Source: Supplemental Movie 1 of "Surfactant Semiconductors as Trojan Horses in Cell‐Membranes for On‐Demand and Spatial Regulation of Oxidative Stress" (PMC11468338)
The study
The authors make a fluorescent, light-sensitive surfactant, AcYF (a fullerenol head group carrying acridine yellow side chains), give it to cultured human Caco-2 cells, a model of the intestinal epithelium, and test how it affects the cells and their oxidative stress in the dark and under light.

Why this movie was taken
It is the reference for two companion movies of cells kept with AcYF for 24 h at a low or a high concentration. Here no surfactant is present. Live Caco-2 cells were filmed on a 3D holotomographic microscope (Nanolive). No stain or fluorescent marker is mentioned for this movie; in this type of imaging, contrast comes from differences in refractive index, shown here in grey. Single panel, 41 frames; the printed clock runs from 00:00:00 to 03:20:00 (h:m:s), about 5 min per frame. Scale bar 20 µm.

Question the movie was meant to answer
What do the shape and mobility of Caco-2 cells look like over a few hours without the surfactant?

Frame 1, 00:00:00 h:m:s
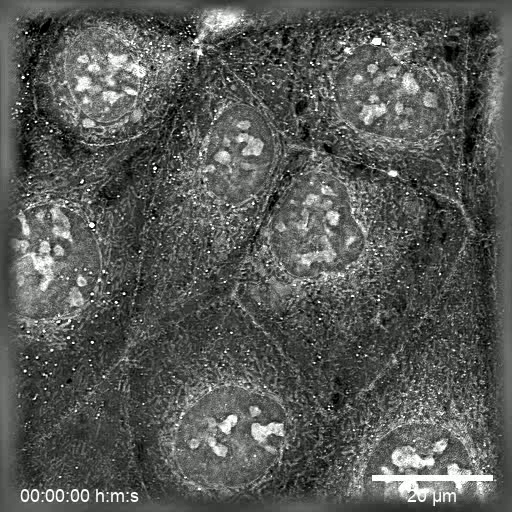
These Caco-2 cells, a human colon carcinoma line that models the intestinal lining, form a flat, continuous sheet in which neighbours press together along shared borders. Without stain, contrast comes from refractive index, so dense structures stand out. Seven nuclei are at least partly in view, most about 12 to 18 µm across, each bounded by a thin envelope and holding several irregular dense bodies. These are most likely nucleoli, where ribosomes are made; large, multiple nucleoli are common in growing carcinoma cells. Around the nuclei lies a mesh of short threads, probably mostly mitochondria, thinning toward the cell edges. The scattered compact dots are probably lipid droplets, perhaps with some lysosomes. Thin lines meeting at corners between cells mark the contacts, where epithelial cells normally hold together through adherens and tight junctions, though the proteins are not visible here.

With no AcYF present, the film asks how much such cells normally move and change shape, the baseline for judging the surfactant. At the start the cells look healthy: spread, in contact, with smooth nuclear outlines and no obvious blebbing, shrinkage or nuclear fragmentation. No cell in view shows condensed mitotic chromosomes. Motility cannot be judged from one frame.

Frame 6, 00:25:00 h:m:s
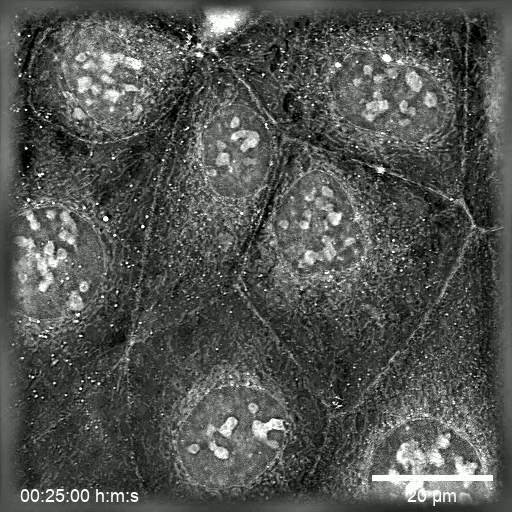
The untreated sheet is active but stays in place: over 25 minutes each cell keeps its neighbours, and most nuclei shift by only about 1 µm, with no sign of directed migration. The clearest reshaping is in the central cell, whose nucleus goes from a rounded triangle with a bulging side to a smoother egg shape while its nucleoli change arrangement. Cytoskeletal forces acting on the nucleus probably cause this, although slight rotation or tilt through the imaged plane could also contribute. In the lowest fully visible cell, the nucleolar pattern is almost unchanged, so this motion varies between cells.

Inside the cells, transport continues: two dense granules beside the upper right nucleus move about 3 µm, and a dense body at a cell border slides steadily about 2 µm along it. Cell contacts now look sharper and more continuous, but their clarity fluctuates, so a focus shift may explain this rather than junction strengthening. No cell rounds up, blebs or divides.

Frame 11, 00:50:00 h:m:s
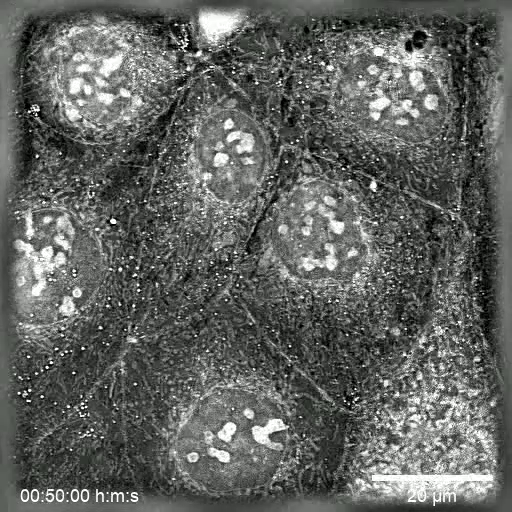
The lower right cell abruptly changes state while its neighbours stay put. Through about 00:40 it keeps a clear nucleus, although its cytoplasm is already brightening; by 00:45 the nuclear rim is breaking up and coarse material fills the nucleus around its nucleoli, and by 00:50 nuclear envelope and nucleoli can no longer be made out. Its border with the cell above has bowed inward, consistent with contraction and thickening. Entry into mitosis is plausible, since rounding and envelope breakdown can be this quick and nucleoli normally disperse at that stage, but individual condensed chromosomes are not resolved. The nucleus may instead have moved out of the imaged plane as the cell thickened, and early death is not excluded.

In the upper right cell, a low-index body beside the nucleus grows into a cluster of rounded compartments, probably fluid-filled vacuoles, perhaps from macropinocytosis. The border below that cell shifts roughly 2 µm toward the central cell, carrying its dense body along. Without surfactant, then, the sheet still remodels locally.

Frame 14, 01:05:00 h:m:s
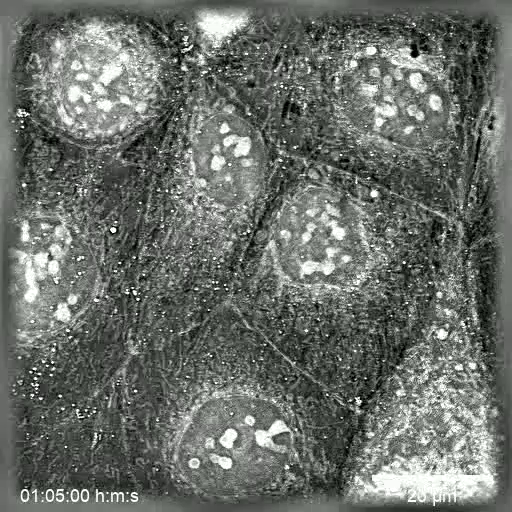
The lower right cell is now most likely in mitosis. At 00:55 a cluster of curved, dense rods, roughly 1 µm wide and a few µm long, radiates from its centre, resembling condensed chromosomes in a prometaphase rosette. This strengthens the earlier suggestion of mitosis over early death or simple nuclear displacement. By 01:05 the rods are no longer resolved, and no metaphase plate or separating chromosome sets can be seen; the chromosomes may have moved out of the imaged plane. A low-index cleft now marks the cell's border with its neighbours, consistent with mitotic rounding, in which cortical actomyosin tension and cell pressure pull the margin in.

The upper left cell also draws in its tapered side and becomes rounder, but it keeps its nucleoli, so this looks like interphase contraction. In the upper right cell, the vacuole cluster shrinks, probably by fluid loss or fusion with other membranes, although movement out of plane is possible. A new low-index body appears beside the narrow central nucleus.

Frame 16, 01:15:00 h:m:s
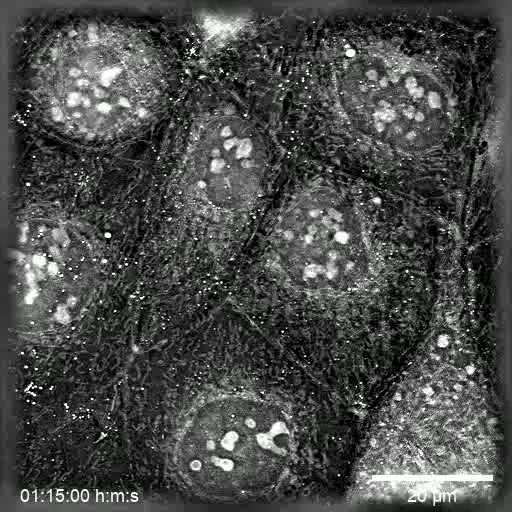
The lower right cell stays in its presumed mitotic state without visibly completing division: no nucleus has reformed, and neither a metaphase plate nor two chromosome sets can be seen. Its interior changes at 01:15, when the coarse, dense material gives way to a finer, streaky texture and compact granules, probably lipid droplets, stand out near its margin. Organelles may be rearranging around a spindle, but the streaks do not identify one, and the image is dimmer overall, so part of the change may be contrast or focus. The cell's margin barely moves and a narrow extension still reaches up between neighbours, so rounding is incomplete in this plane.

In the upper right cell, a dense granule travels about 3 µm along the nucleus, mostly in the first five minutes, suggesting motor-driven transport. Its vacuole cluster is replaced by a patch of much smaller low-index pockets by 01:15, consistent with fragmentation or with a new depth in view. The low-index body beside the narrow central nucleus narrows, then disappears, consistent with fluid loss or movement out of plane. The lowest cell's nucleoli remain nearly unchanged.

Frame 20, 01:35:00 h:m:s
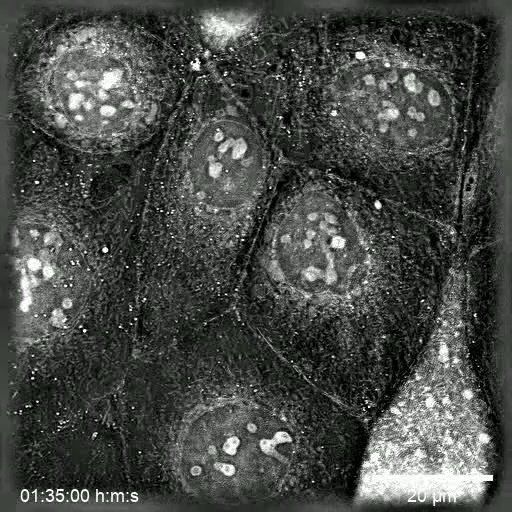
The lower right cell resumes contracting, so the rounding that stalled at 01:15 now advances. Its left margin steepens, its right side draws in to expose a low-index gap, and the extension between its neighbours tapers, while the cell interior becomes denser and more granular. Cortical actomyosin tension probably drives this as the cell thickens. Coarse clumps appear deep in the cell at 01:20 and 01:25, possibly chromosomes, but they do not persist and no plate or separation is visible. Mitosis remains likely but unproven; prolonged arrest or a dying cell is still possible.

The neighbours hold their places, and the border between the central and lowest cells stays continuous up to the contracting cell. In the central nucleus, two nucleolar bodies come to form one elongated body from about 01:25. This could be fusion, since nucleoli behave like liquid droplets in other cells, or overlap in this plane. The upper left cell keeps its nucleus, now more clearly outlined, supporting interphase contraction.

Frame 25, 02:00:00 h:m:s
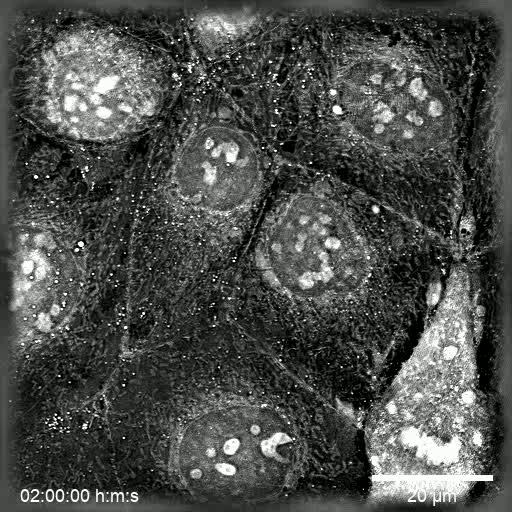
The lower right cell is dividing: its chromosomes come into view as a compact bar, which makes the dying-cell alternative unlikely. At 01:55 a dense, ragged band appears deep in the cell, near the limit of the field, with faint streaks converging above it that may be spindle fibres. By 02:00 it is a sharper, slightly curved bar about 11 µm long and a few µm thick, some 2 µm farther toward the cell's tapered end, and the cell body behind it has narrowed from about 20 µm at 01:50 to 18 µm. A chromosome set moving poleward in early anaphase, with its sister outside the field, fits best; a shifting metaphase plate is not excluded because no sister set is in view. About 70 minutes separate loss of the nuclear outline from this bar.

The lower left flank draws in, leaving a wider gap, and small rounded bodies appear beside the neck, probably blebs or retraction remnants.

Neighbouring cells stay in place. The upper central nucleus becomes rounder, while the central cell's elongated nucleolus looks lobed again by 02:00, weakening the fusion reading. The upper left cell thickens further but keeps its nucleoli.

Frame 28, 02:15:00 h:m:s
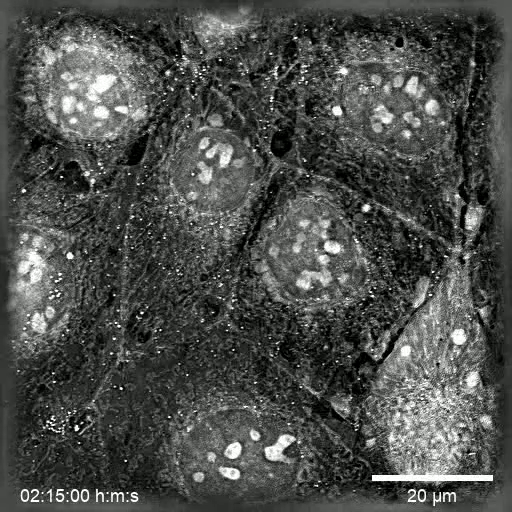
The lower right cell is pinching in two. Behind the chromosome bar, at the limit of the field, both flanks draw in together, so the cell body there narrows from about 18 µm at 02:00 to 13 µm at 02:05 and 10 µm at 02:10, with low-index gaps opening on both sides. This is most likely a cleavage furrow, drawn in by an actomyosin ring, a structure known from dividing animal cells but not visible here. The bar, now a deeper arc with its hollow side toward the cell's tapered end, then fits one anaphase set curved around its spindle pole, with the sister set beyond the field. By 02:10 the arc has become a diffuse dense patch and by 02:15 fine granules, probably because the chromosomes are decondensing, although movement out of the imaged plane could contribute. No nuclear outline has reformed. Lengthwise streaks in the neck may be actin bundles or aligned organelles. The neighbouring cell's lobed edge lies closer, narrowing the gap.

The upper left nucleus regains a clear rim as the dense cytoplasm around it fades, so the cell may be relaxing, though a shallower optical section could look alike. Low-index bodies enlarge near several cell borders, one to about 4 µm where cells meet, probably vacuoles or fluid-filled gaps.

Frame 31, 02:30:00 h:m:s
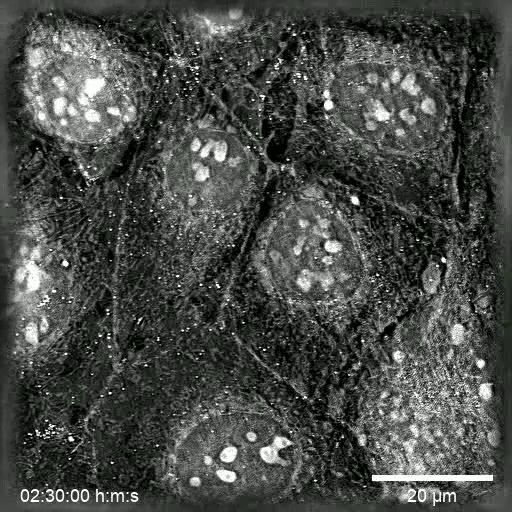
The upper daughter of the lower right cell is leaving mitosis and spreading again, as cells normally do when cortical tension falls. Its lower left margin advances steadily by about 5 µm toward the lowest cell, the cleft beside its neck shortens, and its dense interior fades and becomes more even, consistent with thinning. Where the chromosomes were last seen, about 20 rounded bodies near 1 µm across become distinct. They are less dense than the large droplets near the cell margin, so they are probably prenucleolar bodies, the small nucleolar assemblies that form at the end of mitosis and later coalesce into nucleoli in human cells (PMC5705821); vesicles or small droplets are less likely. No nuclear rim is visible yet. The tapered end behind the furrow is now blunt and wider, and the sister daughter lies outside the field, so final separation of the two cannot be followed.

The neighbours stay in contact. Low-index bodies beside the upper left cell shrink, while the large one where cells meet persists. The arched nucleolus in the upper central nucleus resolves into separate lobes, further weakening fusion or stable joining as a general reading of nucleolar contacts here.

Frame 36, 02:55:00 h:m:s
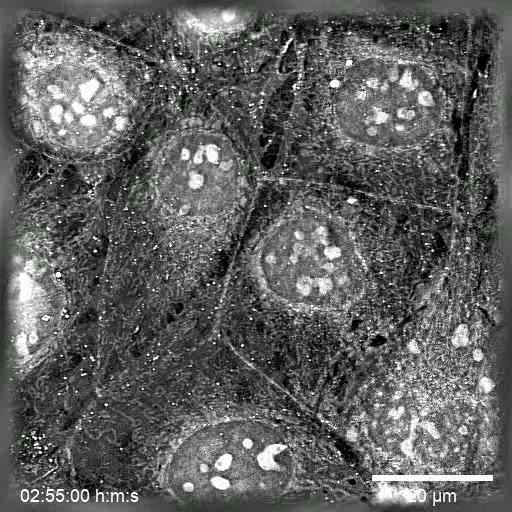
The upper daughter of the lower right cell is rebuilding its nucleus after division. Its small dense bodies persist and join: a branched body several µm long takes shape from about 02:40 to 02:55, and the largest dense body grows from about 3 to 7 µm², while smooth-textured material spreads between the bodies and granular cytoplasm stays outside. About 50 minutes after the chromosome bar, this is best explained by prenucleolar bodies coalescing into nucleoli inside a reforming nucleus. A nuclear rim is not yet clear. Dense material brightens just beyond this cell, at the limit of the field near the former furrow; it may be the sister's margin or a leftover of the intercellular bridge, but too little is in view to tell.

The sheet also shifts its borders without cells trading neighbours. A junction in the lower left moves about 5 µm, while most nuclei move 1 to 2 µm, suggesting cell edges slide or spread faster than cell bodies. The low-index pocket where cells meet lengthens into a slit crossed by fine strands, more consistent with an intercellular gap than a vacuole.

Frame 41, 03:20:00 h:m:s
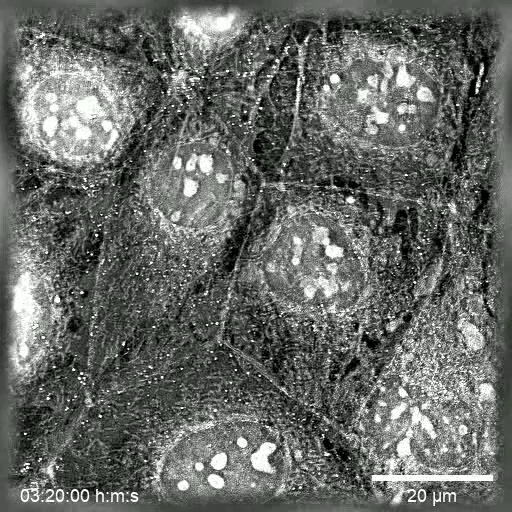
The upper daughter of the lower right cell now has a recognisable nucleus, so mitotic exit is established. Its dense bodies are sharper and slightly larger, the branched group persisting among them, which fits nucleoli maturing in early interphase. By 03:20 smooth-textured areas with partial curved rims lie on either side of the branched group, about 19 µm across together, where a nuclear envelope has probably reformed. Granular cytoplasm indents the space between them. This could be one lobed nucleus, a common shape soon after division, or two nuclei side by side; one optical section does not decide.

The upper left nucleus shifts 2 to 3 µm toward the lower part of its cell while its nucleoli crowd together and its rim sharpens; translation with slight rotation or tilt would explain this. The left cell's nucleus has mostly passed out of the field. Faint parallel streaks cross the upper central nucleus, perhaps envelope folds or overlying actin bundles. The intercellular slit partly fills with textured material, suggesting cell edges are spreading into it.

Over 3 h 20 min, then, untreated cells remodel and one divides, yet the sheet stays together without cells changing neighbours.

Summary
Untreated Caco-2 cells form a cohesive sheet in which each cell keeps remodelling while contacts hold neighbours together. Without stain, refractive index shows nuclei, probable nucleoli, thread-like organelles (probably mitochondria) and borders. Granules travel about 3 µm within 25 minutes, probably by motor transport, and low-index vacuole-like bodies come and go (00:50 to 01:15). The upper left cell rounds without losing its nucleoli, so it contracts in interphase.

The lower right cell divides. Its nuclear envelope and nucleoli are lost from view at 00:45 to 00:50, rods resembling condensed chromosomes appear at 00:55, and its margin draws in further by 01:35, probably through cortical actomyosin tension. A compact chromosome set is in view from 01:55 to 02:05 and moves toward the cell's tapered end, while the cell body behind it narrows from about 20 to 10 µm (01:50 to 02:10), most likely a cleavage furrow at the limit of the field. The daughter in view then spreads (02:15 to 02:30), small bodies appear where its chromosomes were and join into nucleoli, and a nucleus is back by 03:20. The sister lies outside the field, so its nucleus and final separation are not seen. Other nuclei that stay in view remain in interphase; the left cell's nucleus mostly leaves the field.

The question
The movie answers this for one field. Without AcYF, most cells stay flat, spread and polygonal, with ovoid nuclei and continuous borders; compare 00:00, 01:35 and 03:20. Mobility is low: from first to last frame, the clearly visible interphase nuclei shift by roughly 2 to 9 µm, less than one nuclear length, without swapping neighbours. Many shifts share a direction, but the upper right nucleus hardly moves, so stage drift alone cannot explain them and slow movement within the sheet is likely. Shape changes are mostly local, except in the dividing cell (00:50 to 02:30). One field of about seven cells and one optical section cannot give a population average, and no surfactant effect can be judged here alone.

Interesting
1. The dividing cell never fully rounds up in this plane: it keeps a long neck and takes about 70 minutes from nuclear loss to the chromosome set seen near anaphase, yet it cleaves. In the companion high-AcYF movie a cell keeps a similar neck, takes about 50 to 55 minutes and separates into two daughters, so incomplete rounding may be usual for these flat cells. Confidence is high for mitosis, good for the furrow and low for whether the daughter's nucleus is lobed or double. H2B, tubulin and membrane markers, filmed in full 3D over a wider field, would test this.

2. Nucleoli in the lowest cell keep their arrangement for over three hours while many become smoother and rounder (00:00 versus 02:30). Liquid-like relaxation or reduced ribosomal RNA synthesis could explain this; focus could too. Confidence is moderate for the change and low for the cause. Tagged fibrillarin or NPM1, nascent-RNA labelling and a light-dose control would help.

3. Low-index spaces open where cells meet, and one becomes a slit crossed by strands (02:15 to 02:55). It may be a fluid-filled gap in a sheet that stays attached. Confidence is moderate. Extracellular dextran with ZO-1 or E-cadherin imaging would separate gap from vacuole.

